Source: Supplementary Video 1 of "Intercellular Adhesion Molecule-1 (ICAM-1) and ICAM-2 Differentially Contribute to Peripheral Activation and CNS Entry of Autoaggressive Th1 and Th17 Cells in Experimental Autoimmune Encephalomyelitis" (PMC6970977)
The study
The authors test what the adhesion molecules ICAM-1 and ICAM-2 do in the activation of myelin-specific CD4+ T cells and in their entry into the central nervous system, in a mouse model of multiple sclerosis.

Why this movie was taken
It compares two kinds of dendritic cells (DCs) side by side in the popliteal lymph node of a living, anaesthetised wild-type mouse. LPS-matured DCs, wild-type (blue/cyan) or lacking both ICAM-1 and ICAM-2 (red, can look orange), were loaded with MOG peptide, mixed 1:1 and injected into the foot; 18 h later naive 2D2 CD4+ T cells, which recognise this peptide, were given intravenously. T cells express GFP (green); DCs carry CellTracker dyes; high endothelial venules (HEV) are labelled with MECA-79 antibody (brown/orange). Two-photon z-stacks (4 µm spacing) were taken every 20 s for 20-30 min, starting soon after T cell transfer. Single panel; opens with a colour-key card. Clock in min:s; scale bar 32 µm. The white line is probably a cell track (not explained).

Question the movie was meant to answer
How does a T cell interact with wild-type and ICAM-1/ICAM-2-deficient DCs over time, and does it differ between them?

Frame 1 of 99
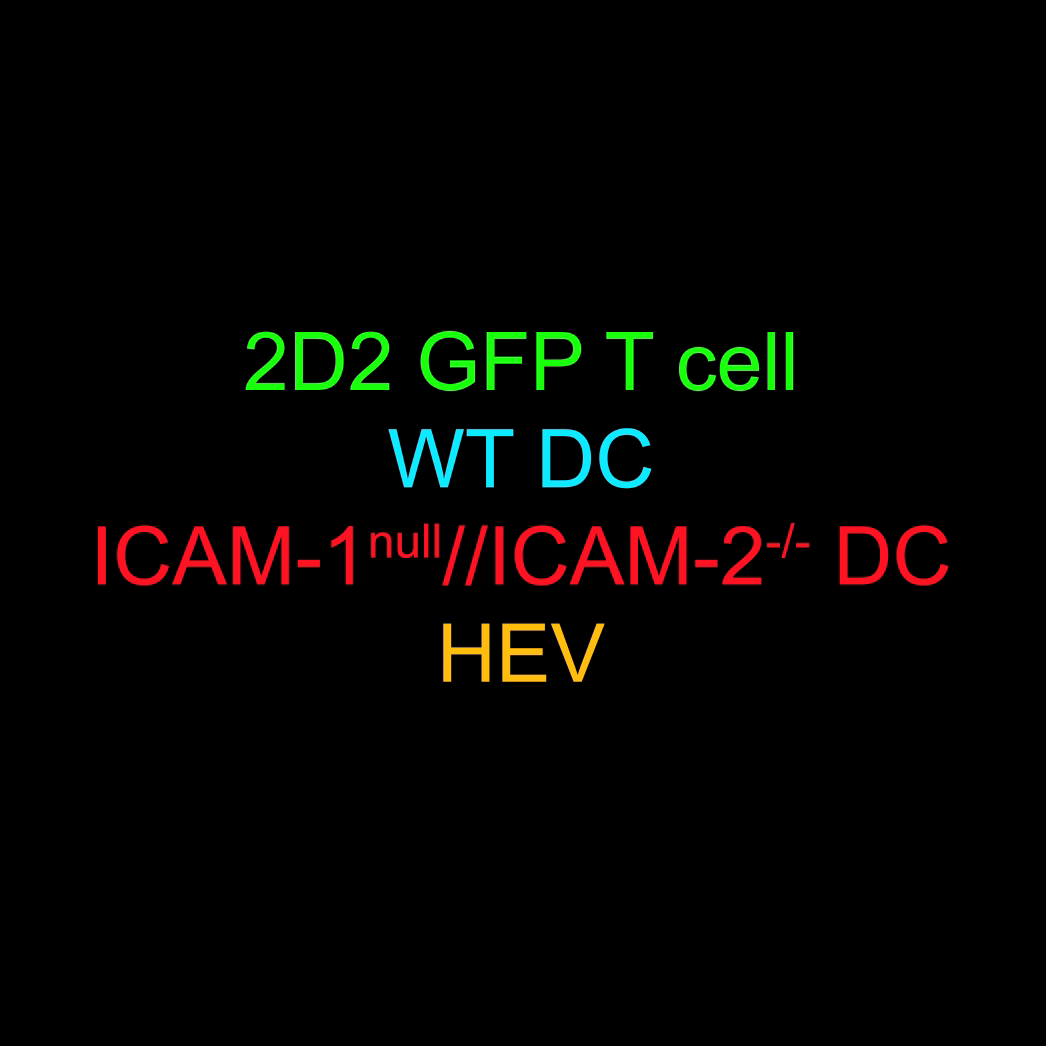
Naive 2D2 CD4+ T cells, whose receptor recognises MOG peptide on MHC class II, are about to search a popliteal lymph node for dendritic cells displaying that peptide. Naive T cells normally leave the blood across the tall endothelium of high endothelial venules, whose MECA-79-reactive sugars capture them through L-selectin, then crawl through the paracortex sampling DCs. Recognition of peptide raises calcium and tends to stop the T cell. Receptor signals and chemokines also activate the integrin LFA-1, which binds ICAM-1 and ICAM-2 and, in other systems, helps hold the synapse together.

The experiment removes those ligands from only one of two DC populations, both matured and peptide-loaded, so the same T cells can choose between them in the same tissue. If DC ICAMs are needed to hold a T cell, contacts with the deficient DCs should be shorter or looser; if peptide–MHC and other adhesion pairs suffice, T cells may engage both. The venules and stroma keep their own ICAMs, so T cell entry should be unaffected by the DC genotype.

The system's state cannot yet be read: this opening card only names the GFP T cells, the two DC types and the HEV, and shows no tissue.

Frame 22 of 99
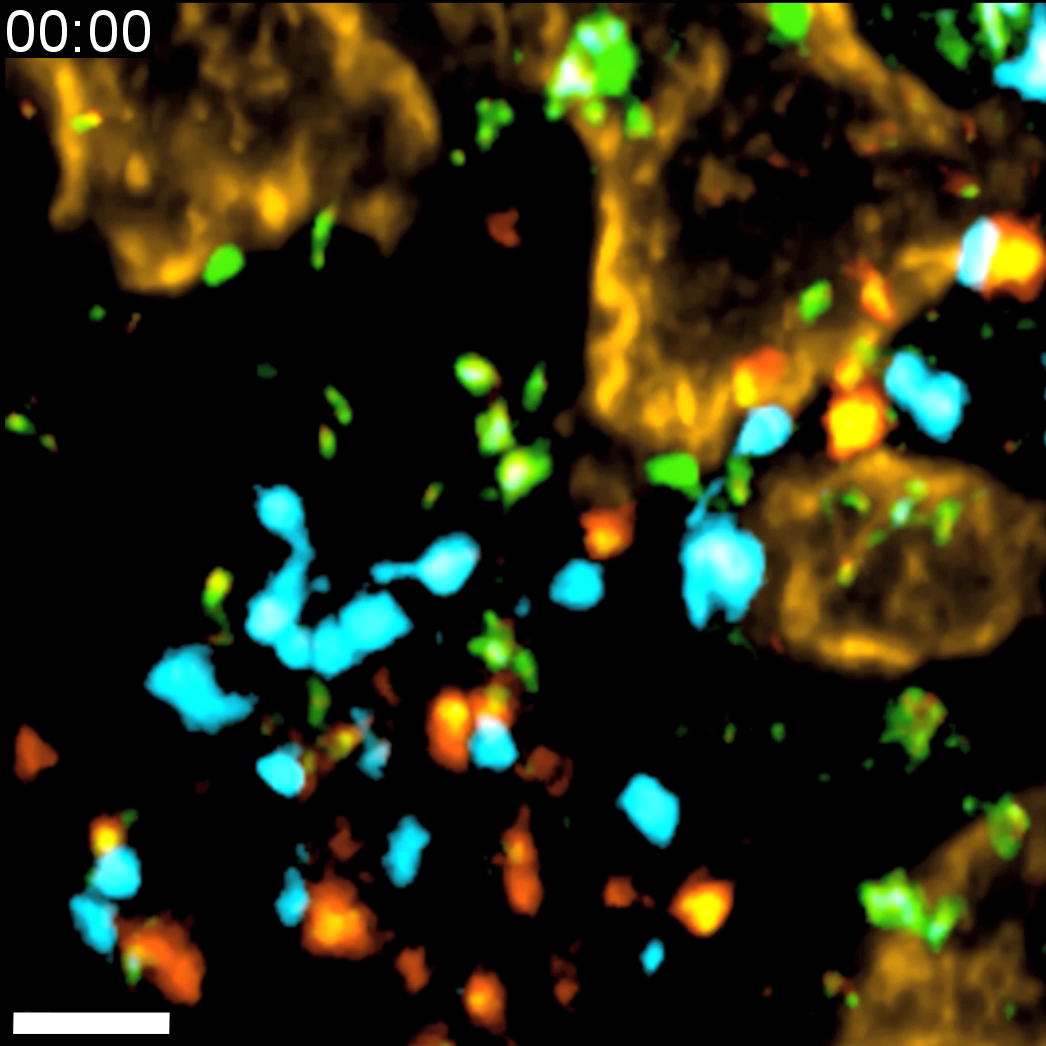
Both DC populations have reached the T cell area and mingle beside the high endothelial venules, so a T cell leaving the blood can meet either genotype within a few cell lengths. Wild-type and ICAM-deficient DCs are both plentiful here, in places side by side, which fits earlier work showing that mature DCs follow CCR7 ligands into lymph nodes largely without integrins. Several wild-type DCs extend processes, which would widen the area a passing T cell can sample.

Some T cells lie on or against the MECA-79-labelled venule walls and others in the tissue between, as expected early after transfer, though a single time point cannot show whether any is crossing. One bright T cell sits between a venule and a large wild-type DC; others lie near ICAM-deficient DCs. Because z-stacks may superimpose cells at different depths, and small mixed-signal bodies may be debris or autofluorescent phagocytes, proximity does not yet prove contact. Whether T cells stay or move on will be the test.

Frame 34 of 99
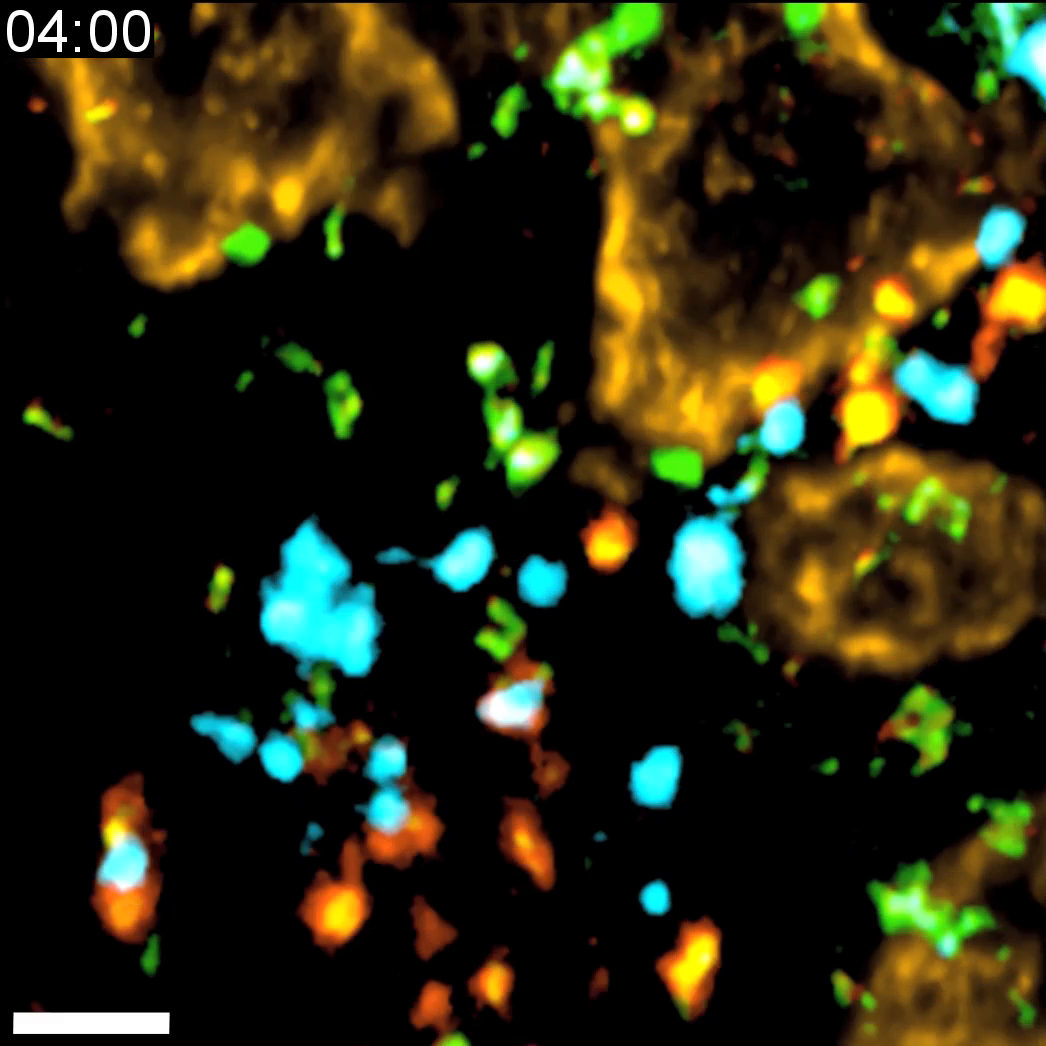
Over these four minutes the DCs do most of the moving, while the brightest T cells hardly leave their places. Wild-type DCs gather into a tighter cluster, drawing in an extended arm as neighbouring bodies press together. Several ICAM-deficient DCs also crawl: one leaves a wild-type neighbour and travels about 20 µm to meet another wild-type DC, roughly 5 µm/min. Losing their own ICAMs therefore does not stop them migrating, probably because actin-driven shape change is enough in this crowded tissue.

The bright T cell at the venule tip near the large wild-type DC stays put, and the one against another venule moves little relative to the wall. Freely searching naive T cells usually cover about 10 µm/min, so something holds these cells. Peptide recognition is possible, but a gap remains between the first T cell and the DC body, and retention at the venule wall fits equally well. The lasting mixed-signal bodies are probably phagocytes. No clear difference between DC genotypes in holding T cells has appeared yet.

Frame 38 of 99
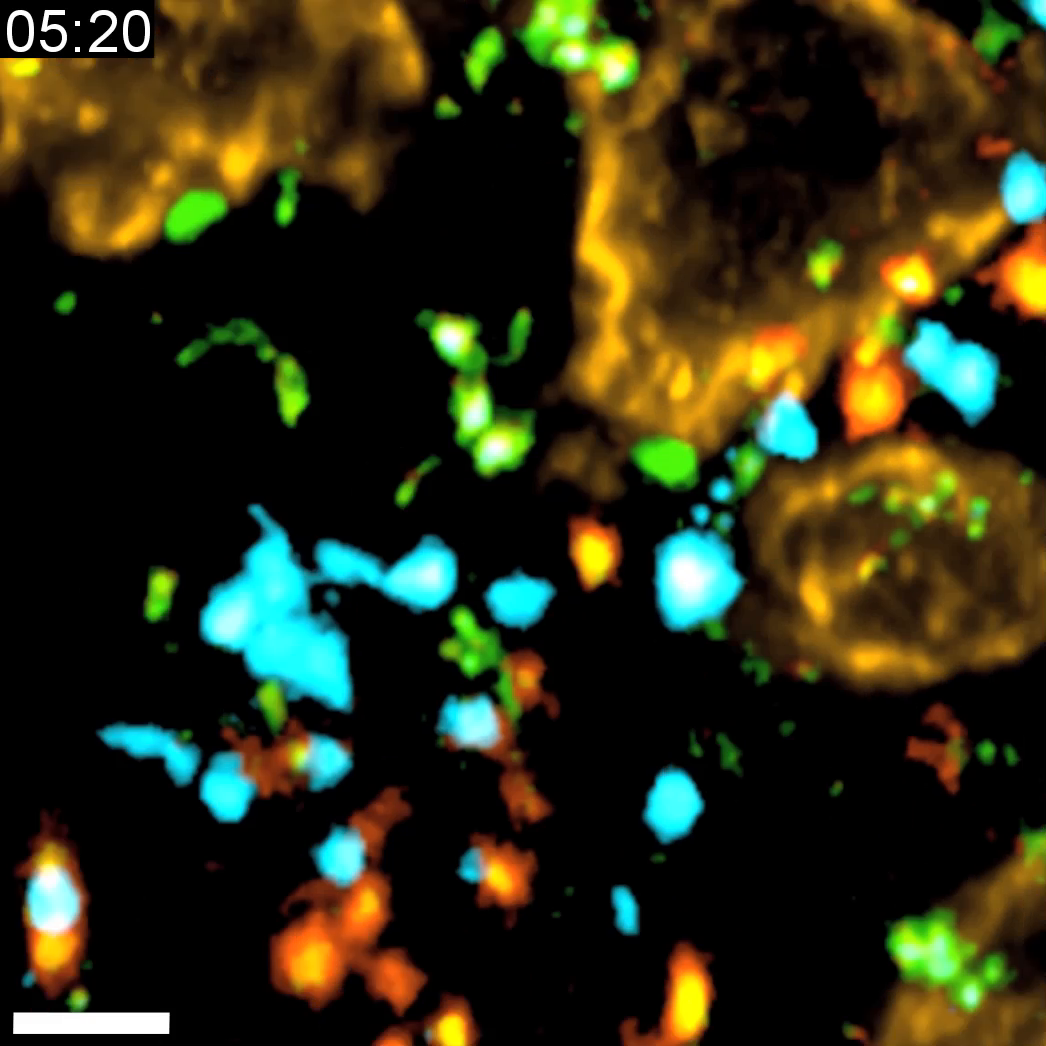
Both DC populations keep reshaping and regrouping, while the two brightest T cells remain in place. A wild-type DC beside the cluster pulls in its process, rounds up, then re-extends it until it reaches the cluster within about a minute; another wild-type body briefly bulges away and merges back. This speed fits actin-driven protrusion and retraction, which would let a DC repeatedly sample its surroundings. Two ICAM-deficient DCs likewise reach toward each other and press together, so their own ICAM-1 and ICAM-2 are not needed for close association.

The T cell at the venule tip and the one on the other venule wall change outline with little net movement, so they are alive and anchored or confined rather than rigid. The first still shows no clear contact with either the large wild-type DC or the nearby ICAM-deficient DC, leaving retention at the vessel as likely as antigen recognition. The view has begun to enlarge by 05:20, so the general outward spread is not migration.

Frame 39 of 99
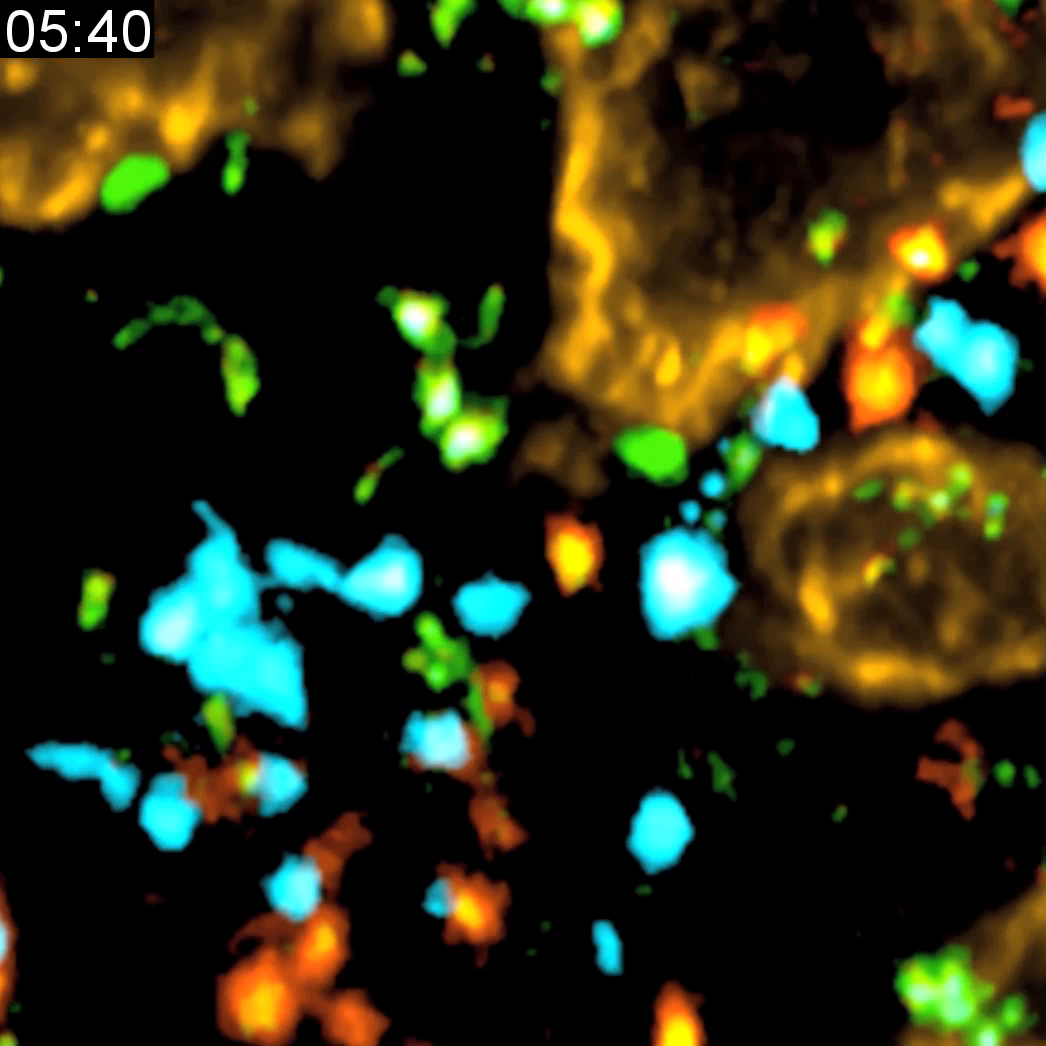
The system gives no new evidence in this step: the 05:40 view is the 05:20 image again, only enlarged, so the unchanged T cells and DCs are not a biological pause. What stands is the state at 05:20. The T cell at the venule tip and the one on the other venule wall have stayed near their places for several minutes, and the wild-type cluster has its slender process and its link to the neighbouring DC. How long those protrusions last cannot be read from a repeated image.

Retention beside the vessel has a plausible basis other than antigen. In other mouse popliteal nodes, T cells that have crossed the endothelium spend about 20 minutes on average in the narrow space between endothelium and stromal sheath (PMC9715433), although they usually crawl there at about 5 µm/min, faster than this cell. Whether it is inside that space is not resolved here. With no new contact made or lost, the two DC genotypes cannot be separated.

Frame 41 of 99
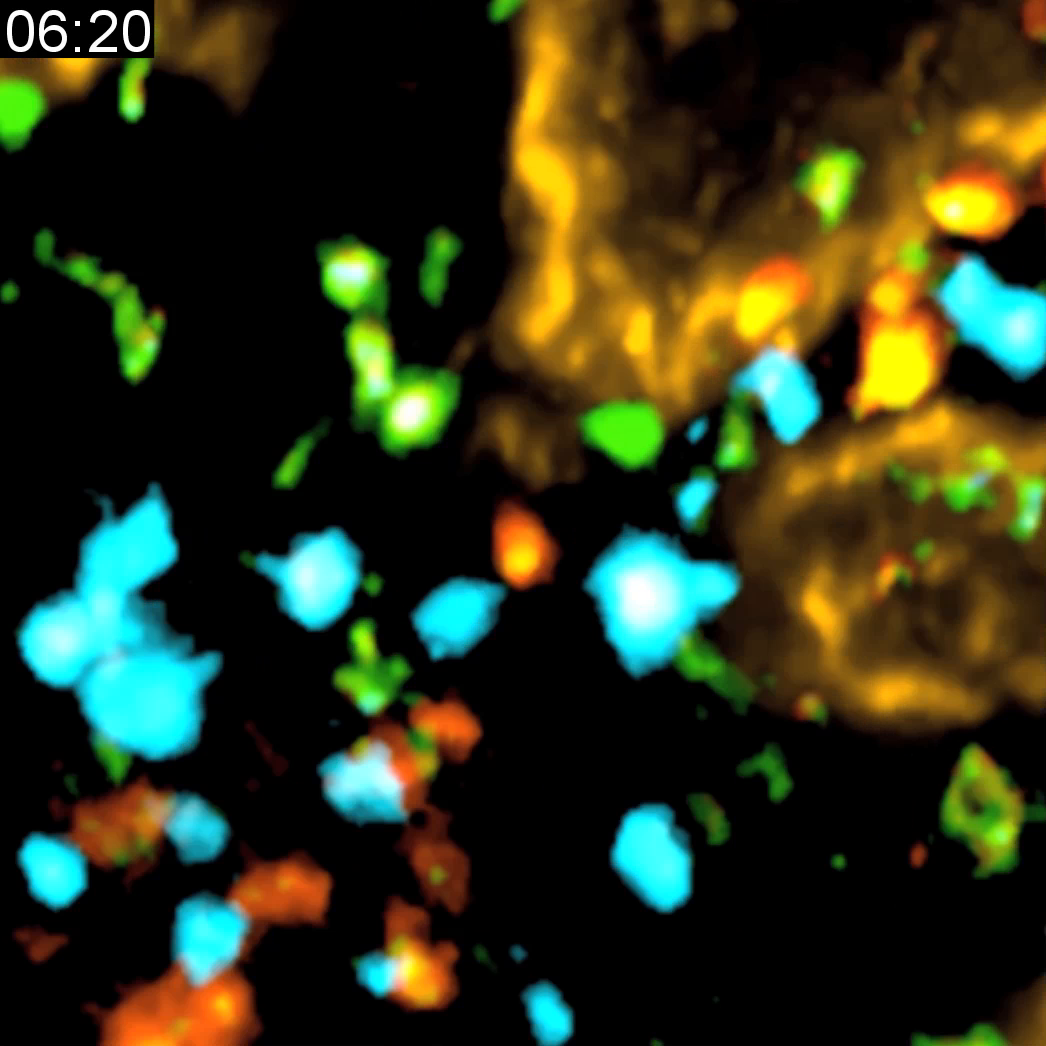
The wild-type DCs exchange contacts within tens of seconds, while both bright T cells stay at their venule walls. By 06:00 the arm that had bridged a DC to the cluster has left that cell, which rounds up. The cluster gains a lobe on the same side, so the arm may have belonged to a cluster member that pulled it back. By 06:20 the rounded DC has a new, shorter process pointing the same way. These links are therefore brief probes more than stable junctions, as actin turnover would allow.

Nearer the T cell, the large wild-type DC pushes a blunt protrusion toward the second venule. Small wild-type-labelled pieces between them briefly line up with this DC, perhaps parts of a thin process or just fragments. The venule-tip T cell becomes wedge-shaped, then rounds again without leaving. It is probing while held, but makes no clear contact with this DC or the nearby ICAM-deficient one, so no genotype preference shows yet.

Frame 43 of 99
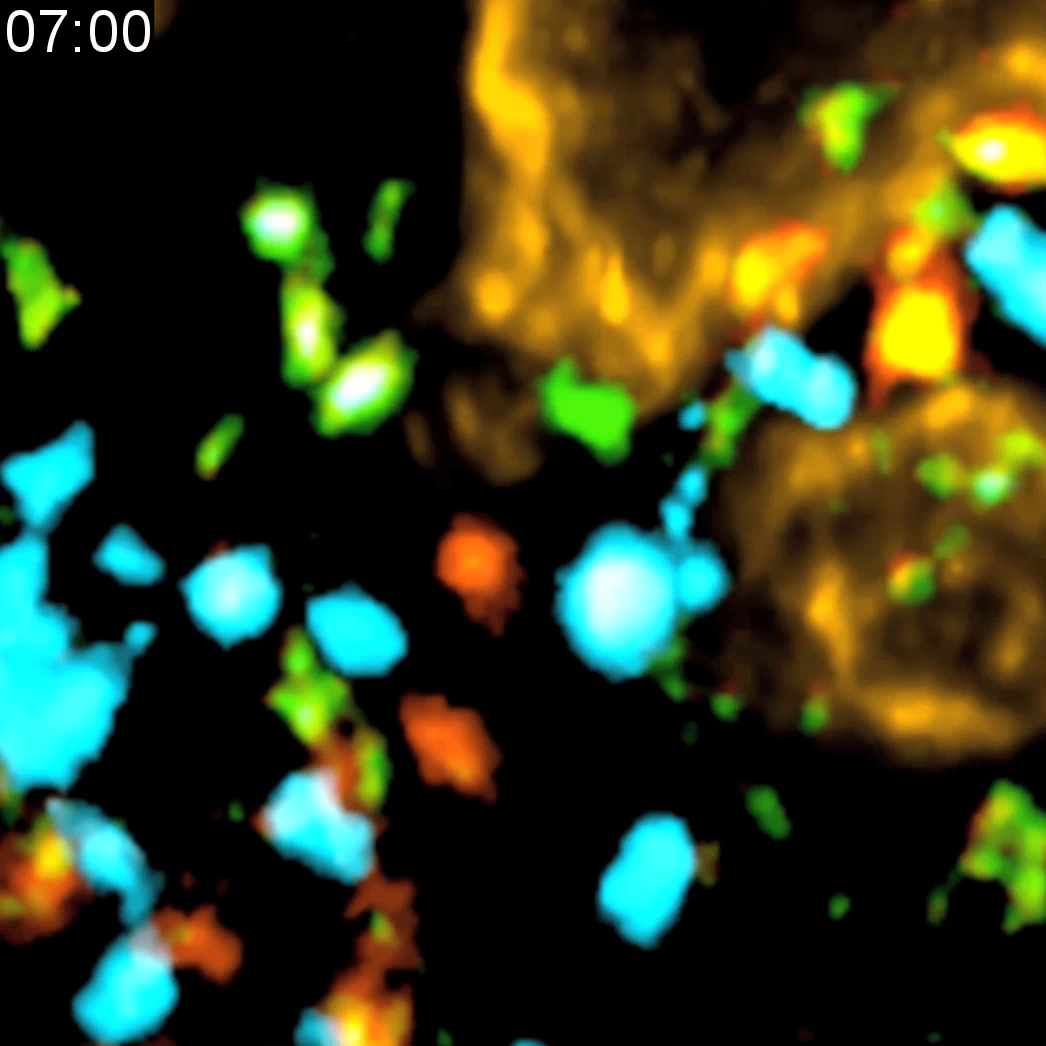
The wild-type DCs keep extending and withdrawing narrow-necked processes, and the T cell at the venule tip elongates without settling on any of them. By 06:40 the rounded DC's short process has grown into a swollen tip on a thin neck; 20 seconds later the neck is gone and the tip lies apart. It may have pinched off, thinned below detection or belonged to a second cell. The cluster also raises a thick arm, whose end then separates or hangs by a fine bridge. The large DC's protrusion narrows to a bulb, and the small pieces beside it line up into a beaded chain, making a thin process likelier than loose fragments.

One ICAM-deficient DC pulls away from its mixed-signal neighbours, so its contacts are transient too. The T cell becomes two-lobed along the wall, a shape consistent with renewed crawling, but still shows no clear DC contact.

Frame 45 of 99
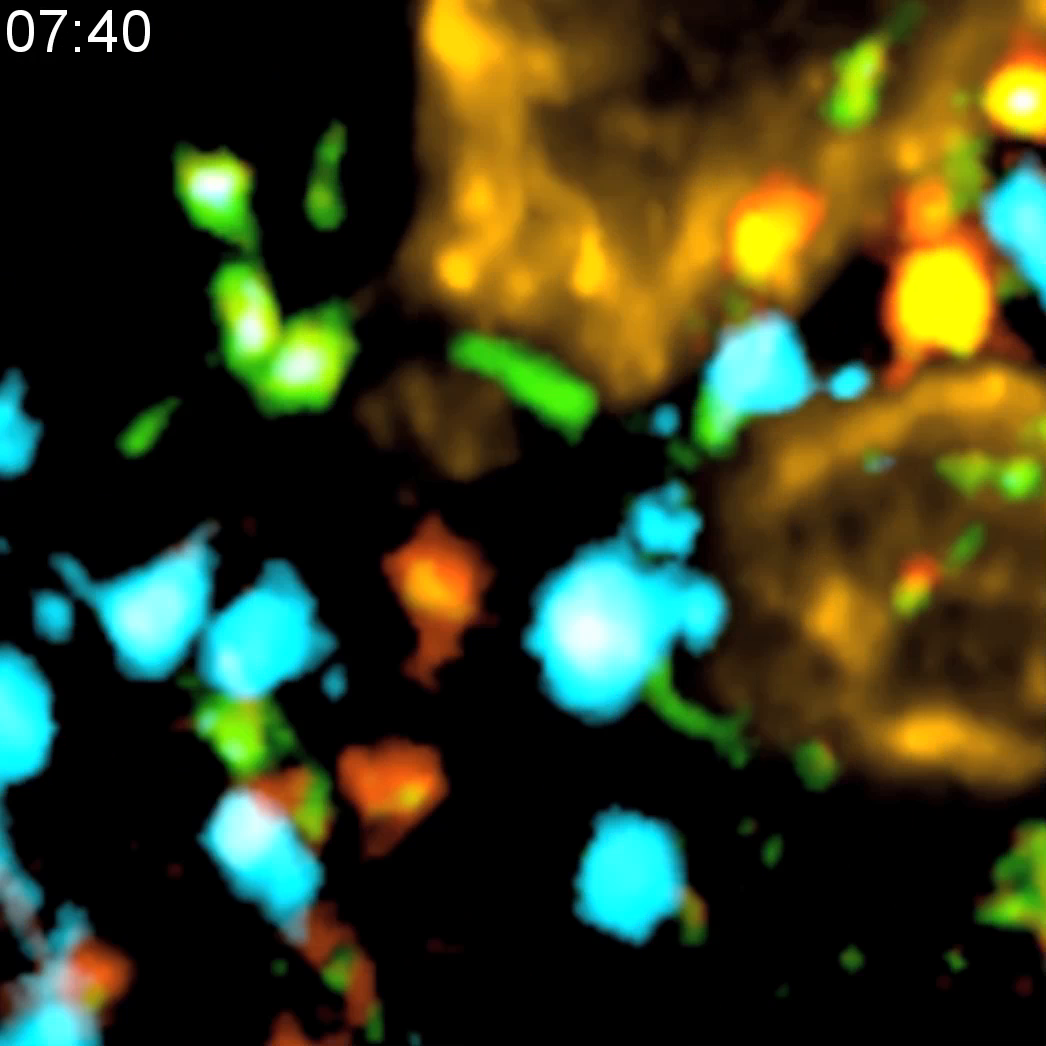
The T cell at the venule tip has polarised, stretching within 40 seconds from a compact, lobed body into a slim, smooth rod about a quarter longer than before, once the enlarging view is allowed for. Its end near the gap between the venules has barely shifted relative to the wall, while the other end has advanced roughly 6 µm along the venule tip, away from the large wild-type DC. This is the shape of a naive T cell starting to crawl, probably with actin pushing the front while the rear still holds. It weakens the idea of a peptide-induced stop, since a T cell engaging antigen usually rounds up. Neither DC genotype touches it.

The large wild-type DC's beaded chain thickens into a process by 07:20, then shortens into a knob against the body by 07:40, which supports a process rather than fragments. The formerly rounded wild-type DC re-extends pointed processes and meets its wild-type neighbour. A nearby ICAM-deficient DC lengthens a tail, so both genotypes keep remodelling.

